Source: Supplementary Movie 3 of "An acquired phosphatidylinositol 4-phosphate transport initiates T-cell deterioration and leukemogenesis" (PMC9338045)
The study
The authors made mice whose T-cells express human ORP4L, an oxysterol-binding-protein relative found in adult T-cell leukemia cells but not in normal T-cells. They study how phosphoinositide lipids are handled in these ORP4L knock-in (KI) T-cells and whether this matters for leukemia.

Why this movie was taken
It follows the lipid PI(4)P in living ORP4L KI T-cells, without any knockdown. Cells carry GFP-P4M-SidM (green), a probe that binds PI(4)P; the authors measure it at the plasma membrane (the cell circumference) and at the Golgi complex. Single-channel confocal time-lapse, one panel, several separate cells in the field. According to the methods, cells are kept at 37 °C, images are taken at 20 s intervals, and baseline is collected for 100 s before anti-CD3 (10 µg/mL) is added to stimulate the cells. The frames shown have no clock, scale bar or mark for the addition, so its exact frame is not known.

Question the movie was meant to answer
Does the PI(4)P probe signal at the plasma membrane and at the Golgi change over time when the cells are stimulated, and if so, how?

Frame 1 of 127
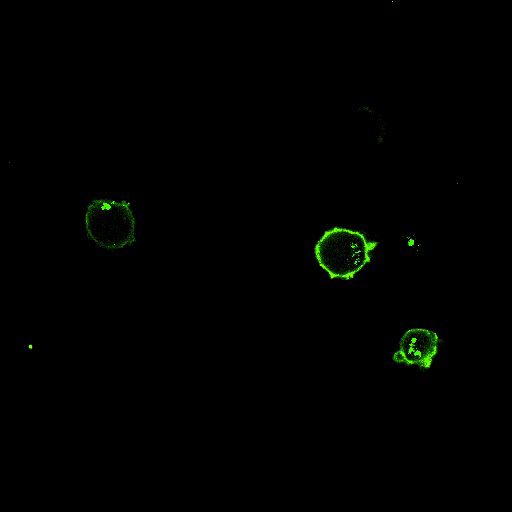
These T-cells are holding two stores of PI(4)P at rest, one at the plasma membrane and one in the Golgi area. GFP-P4M-SidM marks both: in the three well-labelled cells it lines the cell edge and gathers in clusters inside, while the remaining interior, probably mostly nucleus, is dark. Little free probe is visible, so much of it appears to be membrane-bound.

In other cells, PI4KIIIα makes most plasma-membrane PI(4)P, while PI4KIIIβ and PI4KIIα supply the Golgi. PIP5K converts the surface pool to PI(4,5)P2, which phospholipase C splits into IP3 and DAG. In normal T-cells the receptor does this through PLCγ1, but in leukemic T-cells ORP4L couples CD3ε and Gαq/11 to PLCβ3 instead (PMC5025801), so PLCβ3 is the likelier consumer here. Anti-CD3 should therefore raise demand for surface PI(4)P, and the test is whether ORP4L cells drain, maintain or refill each pool.

At the 20 s interval, this first frame falls in the 100 s baseline. The cells start unequal: the central cell has a strong rim and scattered internal puncta, the leftmost a weak rim with one compact, off-centre Golgi-like cluster, and the lower one large clusters plus a bleb-like protrusion, possibly a sign of stress. Probe expression or optical section could explain these differences, so each cell is best compared with itself. The clusters and parts of the central rim are saturated, which would hide small early losses there.

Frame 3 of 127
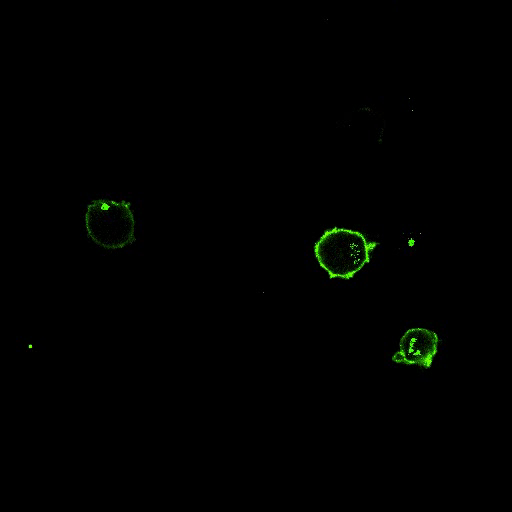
The resting cells are already losing PI(4)P signal at the surface before any expected stimulus. About 40 s have passed, which by the stated protocol is still within the baseline, yet the GFP-P4M-SidM rims of the central and leftmost cells have each lost roughly a tenth of their signal and the lower cell as a whole is down by a similar amount. There is no clear transfer of probe between rim and internal clusters, and the faint haze inside the cells falls too, so the lost rim signal is not reappearing as free probe. In other cells kinases replace PI(4)P about as fast as Sac1, PIP5K and transport proteins remove it. A fall shared by unstimulated cells and by both bound and free probe therefore points first to bleaching, though focus settling or lipid loss cannot be excluded.

The internal membranes are less static than the surface. The central cell's puncta change arrangement from one frame to the next while staying on the same side, and the lower cell's clusters subtly change outline. These are probably mobile Golgi or endosomal elements passing through a thin optical section, so single-punctum changes should not be read as PI(4)P gain or loss.

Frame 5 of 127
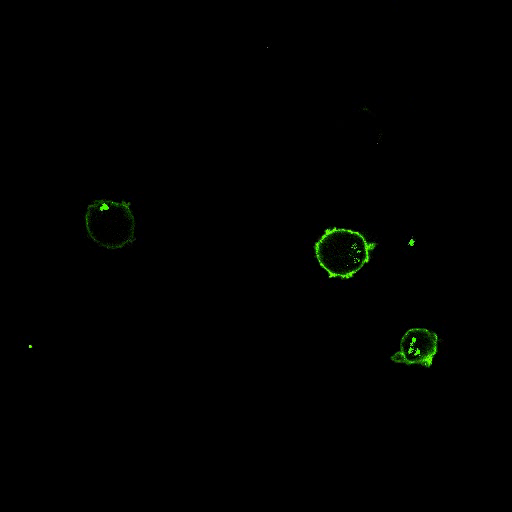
The cells still show both PI(4)P pools, but the surface signal is falling steadily within the stated baseline. By about 80 s the GFP-P4M-SidM rims of the central and leftmost cells have lost about a fifth to a quarter of their starting signal, the lower cell has dimmed by a similar fraction, and the barely labelled fourth cell has almost lost its outline. All cells lose about 5% per frame, and a small isolated spot with no visible cell outline fades as well, so bleaching is the simplest explanation; a shared focus change is another. The Golgi-like clusters stay intense, but they are near saturation and may hide a similar decline, so they do not prove a selective surface loss. Any later fall must clearly outpace this baseline loss to count as a response to anti-CD3.

The lower cell's bleb-like protrusion goes from a rounded loop to a flatter, more pointed shape, probably through local remodelling of its membrane and actin cortex, while internal elements keep shifting in place.

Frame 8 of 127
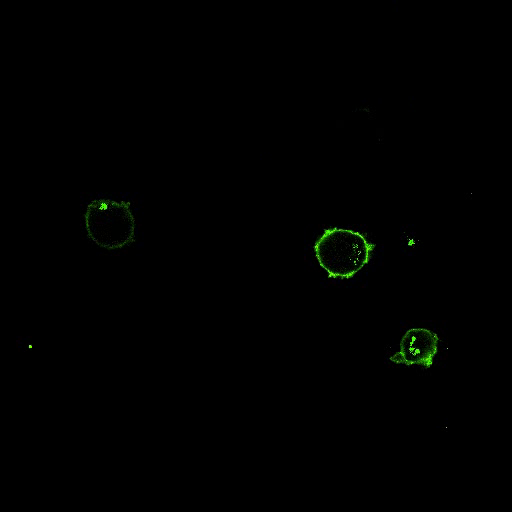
The cells show no abrupt PI(4)P response, although at about 140 s the stated protocol puts them just past the 100 s baseline, so anti-CD3 may already be present. The surface GFP-P4M-SidM signal keeps falling: the leftmost and central rims are down to about two-thirds of their starting signal and the lower cell has dimmed alongside them, with no clear break in pace around the expected addition. Receptor-driven PLC and PIP5K activity could be starting to draw on this pool, but the slope matches the baseline loss.

The leftmost cell's compact Golgi-like cluster now also looks smaller and grainier, its brightest area about 30% down, which weakens the case for selective surface loss. Probe released from membranes should brighten the cytosol, yet the faint interior haze falls in step with the rims. Bleaching or focus drift therefore remains at least as likely as lipid consumption. The central puncta and lower clusters only rearrange back and forth, consistent with mobile membranes.

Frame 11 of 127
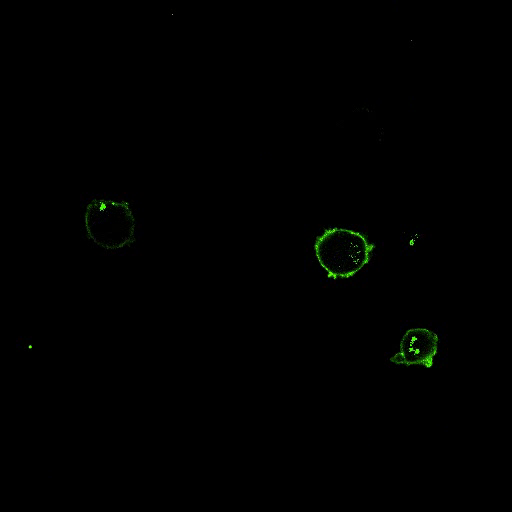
The T-cells have now lost more than 40% of their surface PI(4)P signal at about 200 s, roughly 100 s after anti-CD3 should have arrived. GFP-P4M-SidM still outlines every well-labelled cell continuously, but the central and leftmost rims have both fallen to a little under 60% of their start and the lower cell has dimmed equally. At the contacts of cytotoxic T-cells with their targets, receptor signalling lowers PI(4)P and PI(4,5)P2 within about 2 min (PMC6162341), so a fast receptor effect might be expected by now. Instead the fall is no faster than in the baseline, so either PI4K replaces most of what PIP5K and PLC use, or the antibody is late or weak, and the shared decline is largely bleaching.

The internal PI(4)P membranes keep rearranging. A small punctum persists near the leftmost cell's rim, beside its Golgi-like cluster, and the isolated cluster beside the central cell, probably the Golgi of a weakly labelled cell, loosens into smaller spots. These could be carriers or Golgi elements crossing the optical section; neither shows delivery of PI(4)P to the surface.

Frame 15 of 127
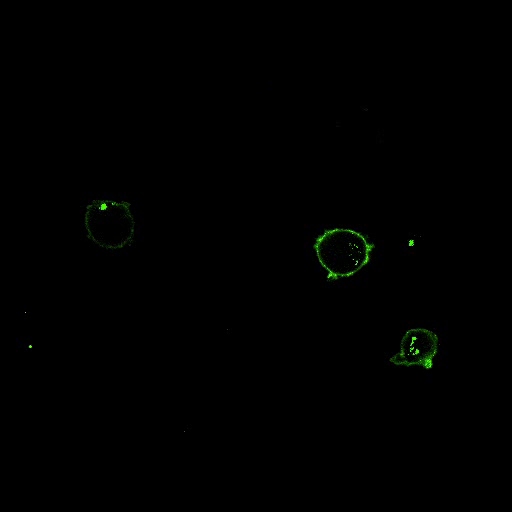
The T-cells have lost about half of their surface PI(4)P signal by about 280 s, nominally 3 min after anti-CD3, while the Golgi-like clusters keep bright cores. GFP-P4M-SidM marks thinner, dimmer rims on the central, lower and leftmost cells alike. The decline is steady and slightly slower than in the baseline, with a half-time of nearly 5 min, so it does not stand out as a receptor response. PIP5K feeding PLC faster than PI4KIIIα refills the surface could contribute, but so could bleaching, which would be easier to see on the rims than on saturated clusters.

The Golgi-like stores are not untouched. The leftmost cell's cluster is compact and steady over this interval, but it stays about as small as at frame 8, roughly two-thirds of its starting bright area, and the lower cell's brightest cluster area has shrunk further. Selective surface loss therefore remains unproven. The isolated cluster re-compacted within 20 s of loosening, which favours Golgi elements moving through the optical section over lasting fragmentation or carrier release.

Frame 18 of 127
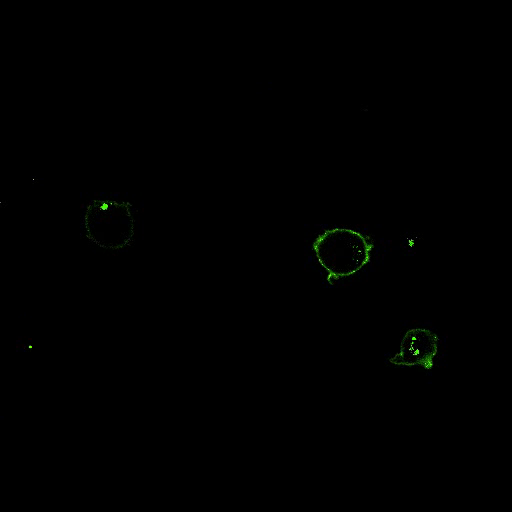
The T-cells keep losing surface PI(4)P signal while their larger Golgi-like stores persist, and the fall now includes one abrupt step. At about 320 s the leftmost, central and lower cells drop by about 13–22% within a single 20 s interval, most strongly where signal is dim, and then return to the earlier pace. Such a simultaneous step could mark a disturbance at antibody addition or a fast receptor response, but a shared focus or brightness change is at least as likely. By about 340 s, nominally 4 min after anti-CD3, the leftmost cell's GFP-P4M-SidM rim is faint and patchy, and the lower rim is also dimmer, yet both retain intense clusters. The interiors show no gain in free probe, so bleaching remains the main alternative to PIP5K and PLC drawing on the pool. The central cell's puncta look sparser, but only in this latest frame, so they do not yet show loss of its internal pool.

The central cell is also remodelling its surface: a small knob on its lower edge opens into a loop and then extends outward as a hook over about a minute. Local actin growth probably pushes out this membrane. Its brightness may reflect folded membrane rather than extra PI(4)P, and its link to receptor stimulation is unproven.

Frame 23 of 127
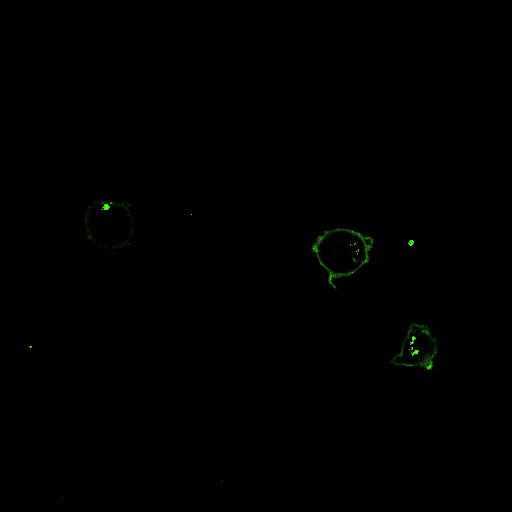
Two of the T-cells are now visibly remodelling their surfaces while PI(4)P signal keeps draining at its earlier pace. At about 440 s, nominally almost 6 min after anti-CD3, the lower cell has gone from a rounded top to a peaked one. The bulge began mid-interval, formed within about 40 s and then held. The central cell's hook keeps lengthening, and a second fold on its right-hand edge opens into a loop. Actin polymerisation, or local release of membrane from the cortex, probably drives both. T-cell receptor signalling can trigger this through Vav and Rac, but the leftmost cell stays round and protrusions were present early, so the link is unproven.

GFP-P4M-SidM still lines these extensions, so the new surface carries PI(4)P. Over these 100 s the central and leftmost rims each lose about another quarter of their remaining signal, to under a third of the start, with no faster phase. The central puncta returned within 20 s, so their sparseness at frame 18 was fluctuation, and the Golgi-like clusters persist.

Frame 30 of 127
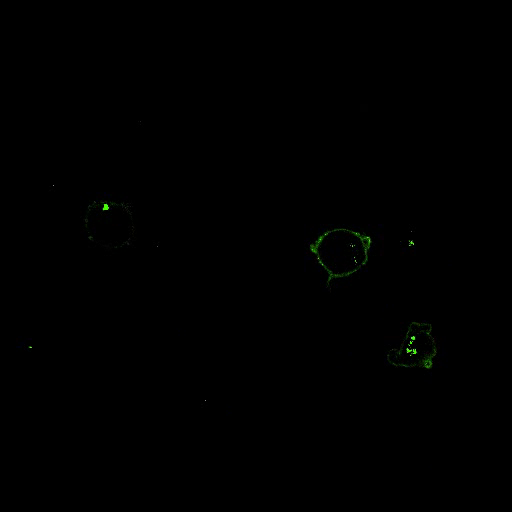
The T-cells are still losing surface PI(4)P signal faster than their larger Golgi-like stores. At about 580 s, nominally 8 min after anti-CD3, GFP-P4M-SidM leaves only fragments of rim on the leftmost cell and about a fifth of the starting rim signal on the central cell, while the leftmost and lower clusters stay intense. The fall is still gradual. PLC-linked consumption fits, but so does bleaching, with saturated clusters hiding a similar loss.

The lower cell's pointed corner blunts and then swells into a rounded lobe over roughly the last minute. This smooth, thin-rimmed shape suggests a pressure-driven bleb, where membrane has come away from the actin cortex, more than a growing actin spike. The central cell's hook fades along its outer part in the last 40 s, probably by leaving the optical section or retracting; local PI(4)P loss is less likely because the adjoining rim persists. The isolated Golgi-like cluster flickers between compact and looser forms without lasting dispersal, but its total signal falls to about a third of the start.

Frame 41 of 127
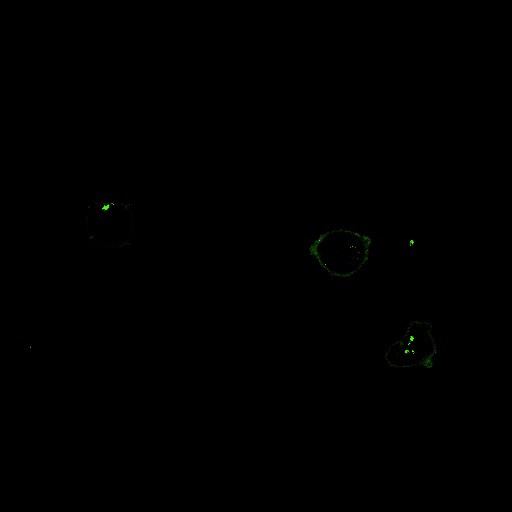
The T-cells continue to lose surface PI(4)P signal, and the internal signal is weakening more visibly too. By about 800 s, nominally 12 min after anti-CD3, GFP-P4M-SidM barely outlines the leftmost cell, and the central rim is down to about a tenth of its start, with the lower rim dimming steadily. The central puncta are fainter and fewer and the lower clusters smaller, while the leftmost cluster stays intense. An isolated far-left spot also fades to under a tenth. This broader loss makes bleaching or focal drift more likely, though PLC-linked consumption could still contribute at the surface.

The central cell's hook shortens to a stub within about 100 s and then vanishes, favouring retraction, probably through actin disassembly and contractility. The lower cell's side protrusion broadens into a lobe more openly continuous with the cell body, which fits cytoplasm filling it under cortical pressure. The isolated Golgi-like cluster compacts, loosens and compacts again, consistent with elements moving through the optical section.

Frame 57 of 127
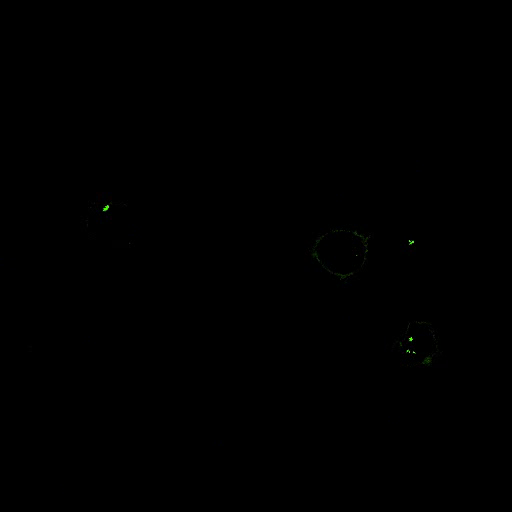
The T-cells have now lost most of their surface PI(4)P signal, while the Golgi-like stores remain the main bright pool. By about 1,120 s, nominally 17 min after anti-CD3, GFP-P4M-SidM leaves a thin, broken rim on the central cell, about 5% of its start, and almost none on the leftmost, yet the large clusters remain intense, though smaller in the lower cell. The central rim has stopped falling over the last minute or so, partly because signal this dim sinks below the display floor. The central cell's outline keeps its size, so focal drift alone is a weaker explanation than I suggested at frame 41. Sustained PIP5K and PLC use outpacing PI4K supply still fits, but so does bleaching, because the central puncta also dwindle to one or two and no freed probe brightens the cytosol.

The lower cell's side lobe shifts slightly inward, then loses most of its outline over about 2 min. Cortical actin may be pulling this bleb-like lobe back, or its thin membrane may simply have faded out of detection. The central cell's side folds flatten while a small new fold persists at its lower edge, so surface remodelling continues.

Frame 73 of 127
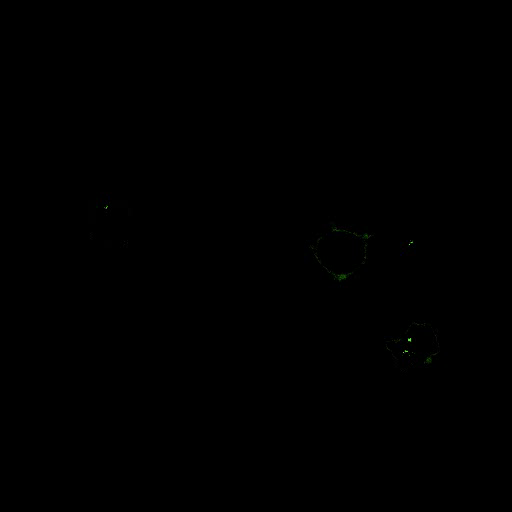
The T-cells are now losing Golgi-like PI(4)P signal clearly, so the decline is no longer mainly at the surface. By about 1,440 s, nominally 22 min after anti-CD3, the leftmost GFP-P4M-SidM cluster has shrunk unevenly to a speck and dropped out of saturation, the lower and isolated clusters are smaller, and the central puncta flicker out. The central rim meanwhile has stopped falling: most of its length stays at a few percent of the start, while its corners and lower fold brighten between about 1,200 and 1,320 s and then partly dim. Gathered membrane could explain that local rise. The pattern weakens the case for selective surface loss and fits bleaching finally bringing saturated clusters into view. Reduced PI4KIIIβ supply, or PI(4)P removal by Sac1 or lipid transfer, could also drain the Golgi; the dark cytosol shows no obvious freed probe.

The central cell goes from rounded to angular by about 1,280 s, with persistent corner projections and a denser lower fold, probably from actin-based protrusion and cortical tension between them. The lower cell's side lobe is outlined again, now pointed, so it has either re-extended or come back into view.

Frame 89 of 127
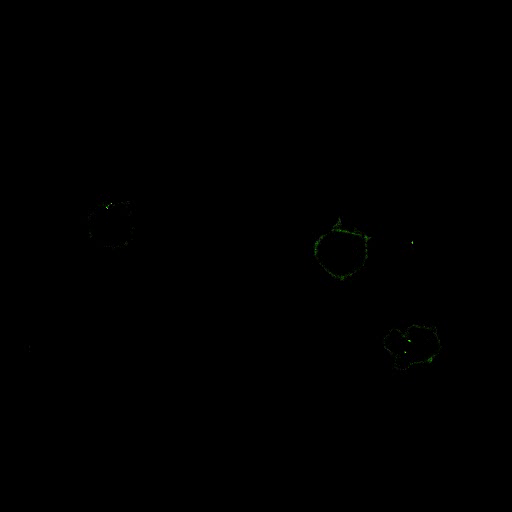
The T-cells are regaining surface PI(4)P signal while most Golgi-like stores keep shrinking, the first time the two pools move in opposite directions around whole rims. By about 1,760 s, nominally 28 min after anti-CD3, the central GFP-P4M-SidM rim has become brighter and more continuous, mainly since about 1,600 s, though it is still only about a tenth of its starting signal. The lower outline fills in and fragments of the leftmost rim return, while the lower and isolated clusters dwindle to specks. Bleaching alone, which I favoured at frame 73, cannot explain this recovery. PI4KIIIα may be refilling the surface as PLC demand eases, or probe freed from the Golgi may be rebinding there. Direct transfer is not visible, and focal drift toward sharper cell edges could also contribute, since all three rims improve together.

The central cell extends an upper spike, probably by actin polymerisation, as its lower fold thins. The lower cell's side lobe rounds up, and a second lobe outlined beneath it from early in the interval persists, consistent with cortical blebbing.

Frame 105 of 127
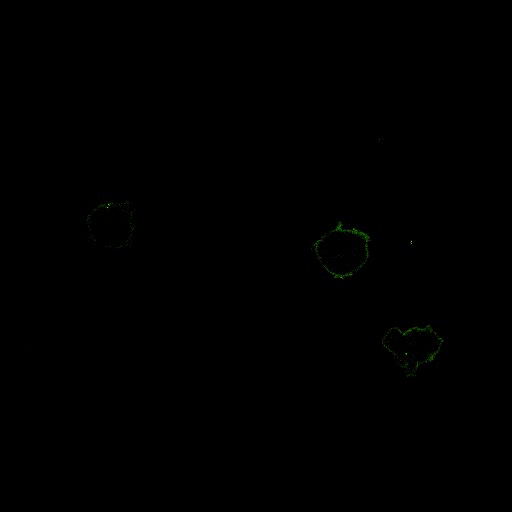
The T-cells keep rebuilding their surface PI(4)P signal while the Golgi-like stores stay nearly exhausted. By about 2,080 s, nominally 33 min after anti-CD3, GFP-P4M-SidM outlines the leftmost and lower cells more completely and the central rim is denser, at about 15% of its start. The rise follows a small dip near 1,800–1,840 s and is clearest from about 1,900 s. The Golgi-like clusters are only flickering specks: the isolated one drops with the dip and, unlike the rims, does not recover beyond brief flashes. A faint patch also returns on the edge of the barely labelled fourth cell, in the same place as its outline at the start. Recovery in four cells without recovery of the clusters argues against a simple rise in overall brightness and strengthens the case for PI4KIIIα resupply outpacing PIP5K and PLC use, or for probe moving from Golgi to surface. A change of focal level that favours cell edges over the Golgi remains possible.

The central cell's spike shortens to a stub, probably by actin disassembly, while its upper-right edge thickens, where membrane folding could exaggerate PI(4)P. The lower cell's second lobe narrows into a downward projection, so active protrusion or tethering now seems as plausible as the blebbing I suggested at frame 89.

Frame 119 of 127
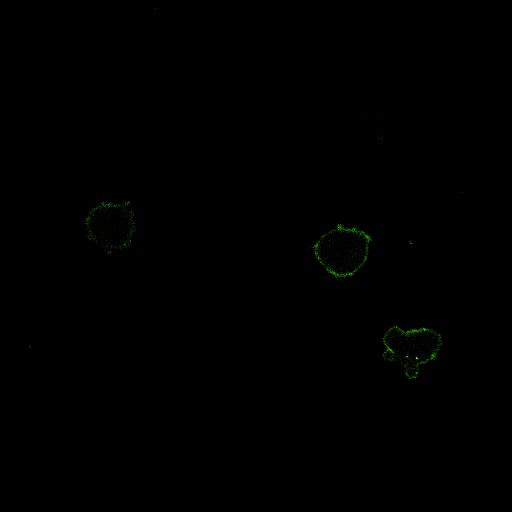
The T-cells are still gaining surface PI(4)P signal, while their Golgi-like stores do not recover to match. By about 2,360 s, nominally 38 min after anti-CD3, GFP-P4M-SidM gives the leftmost and lower cells fuller outlines and the central cell a more even rim. The leftmost cell's last bright internal speck is gone early in the interval, while the lower cell keeps two small ones.

Faint speckle also builds inside the central and lower cells, perhaps free probe. Because the Golgi-like clusters were already nearly empty, probe moving from them poorly explains this late rise. PI4KIIIα resupply fits the rims, but new probe synthesis or a focus change could brighten both rim and interior.

The lower cell's downward projection rounds into a bulb, and a second small loop appears on its side from about 2,260 to 2,320 s. These shapes again favour pressure-driven blebbing over the active protrusion or tethering I raised at frame 105, and may indicate cortical weakening or stress.

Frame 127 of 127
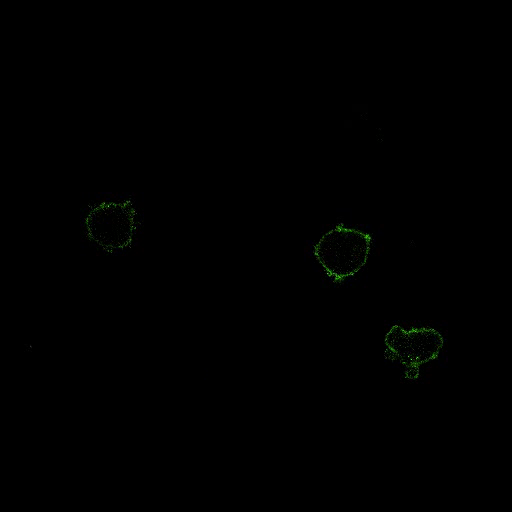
The T-cells end the movie still gaining surface PI(4)P signal, with little left in the Golgi area, the reverse of the balance in the dimmer-rimmed cells midway. At about 2,520 s, nominally 40 min after anti-CD3, the GFP-P4M-SidM rim has reached about 27% of its start on the central cell and about 40% on the leftmost, and the lower cell is up about 30% over this last interval alone. The barely labelled fourth cell's outline is also faintly back. The lower cell's internal specks only flicker, with no Golgi-like cluster rebuilt. Surface PI4KIIIα supply may still exceed use while Golgi supply stays low, and no plateau shows where that balance would settle. Focus drift and possible new probe remain unresolved, and without an unstimulated comparison the sequence cannot be assigned to the receptor.

The central cell pushes out a new knob at its lower edge, which grows over about 100 s, probably by local actin assembly; its brightness may be folded membrane. The lower cell's small side loop loses its clear outline, consistent with retraction or leaving the optical section. Its downward bulb looks more closed off at the neck only in the last frame, so pinching off is not established.

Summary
These ORP4L T-cells start with two PI(4)P pools, marked by GFP-P4M-SidM at the plasma membrane and in Golgi-like clusters. In other cells, PI4KIIIα supplies the surface pool and PI4KIIIβ and PI4KIIα the Golgi. PIP5K and phospholipase C consume the surface pool during receptor signalling; in ORP4L-positive leukemic T-cells the enzyme is PLCβ3 rather than PLCγ1 (PMC5025801). Here the surface signal fell from the first frames by about 5% per frame, without a change of pace at the nominal anti-CD3 addition (about 100 s). Rims were at about 60% by 200 s and half by 280 s. One shared step down came at about 320 s. By about 1,120 s the rims were at about 5% of their start. The larger, saturated clusters stayed bright longer, although their bright area shrank early, then clearly dwindled by 1,440 s. From about 1,600 s the rims recovered, apart from a dip near 1,800–1,840 s, and were still rising at the end, at roughly 27–40% of their start. Golgi-like clusters did not re-form. Throughout, the central and lower cells extended and withdrew folds and lobes, probably through actin assembly, contractility and cortical pressure.

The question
Partly. Both signals change: the plasma-membrane signal falls and partly recovers, while the Golgi-like signal falls later and stays low. Frames 1, 11, 30 and 57 show the surface fall ahead of the larger clusters; frame 73 shows cluster loss; frames 89–127 show surface recovery without Golgi recovery. The movie does not show that anti-CD3 causes this. Its addition is unmarked, the decline began before the expected time, and there is no unstimulated control. Bleaching may explain much of the fall but not the recovery, which focus drift or new probe could contribute to. Cluster saturation makes the relative timing uncertain, and dim rims drop below the display floor, which deepens the apparent minimum. The authors' other PI(4)P recording (Supplementary Movie 2) shows the same fall from the first frame and late rim recovery in control-siRNA cells, so this shape is not peculiar to one field.

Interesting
First, the surface pool recovers while Golgi-like signal stays low. This could mean separate PI4K supply or lasting probe redistribution. I am fairly sure of the pattern, unsure of the cause. In Supplementary Movie 2, rims also recover to about a third in PI4KIIIα-knockdown cells, so PI4KIIIα resupply is not established unless residual enzyme suffices. Imaging z-stacks with a PI(4)P-independent membrane marker and a Golgi marker, with and without PI4KIIIα or PI4KIIIβ inhibitors, would test it.

Second, separate cells recover together, and even the barely labelled fourth cell faintly returns from about frame 100. A shared stimulus could synchronise them, but so could focus or illumination. Overall brightness alone is unlikely, since the clusters do not return. The PI(4,5)P2 recording (Supplementary Movie 1) also shows recovery in control cells but none in its PIP5KB-knockdown panel, which suggests that late recovery is not built into the imaging. I am moderately sure of the synchrony. Autofocus, reference beads and unstimulated or delayed-addition controls would distinguish these.

Third, the lower cell forms several rounded lobes, including a narrow-necked bulb, while the leftmost stays round. This could reflect cortical weakening, stress or activation; I am confident of the shapes, not the cause. An actin reporter with a viability dye and annexin V, with and without anti-CD3 or blebbistatin, would test this.

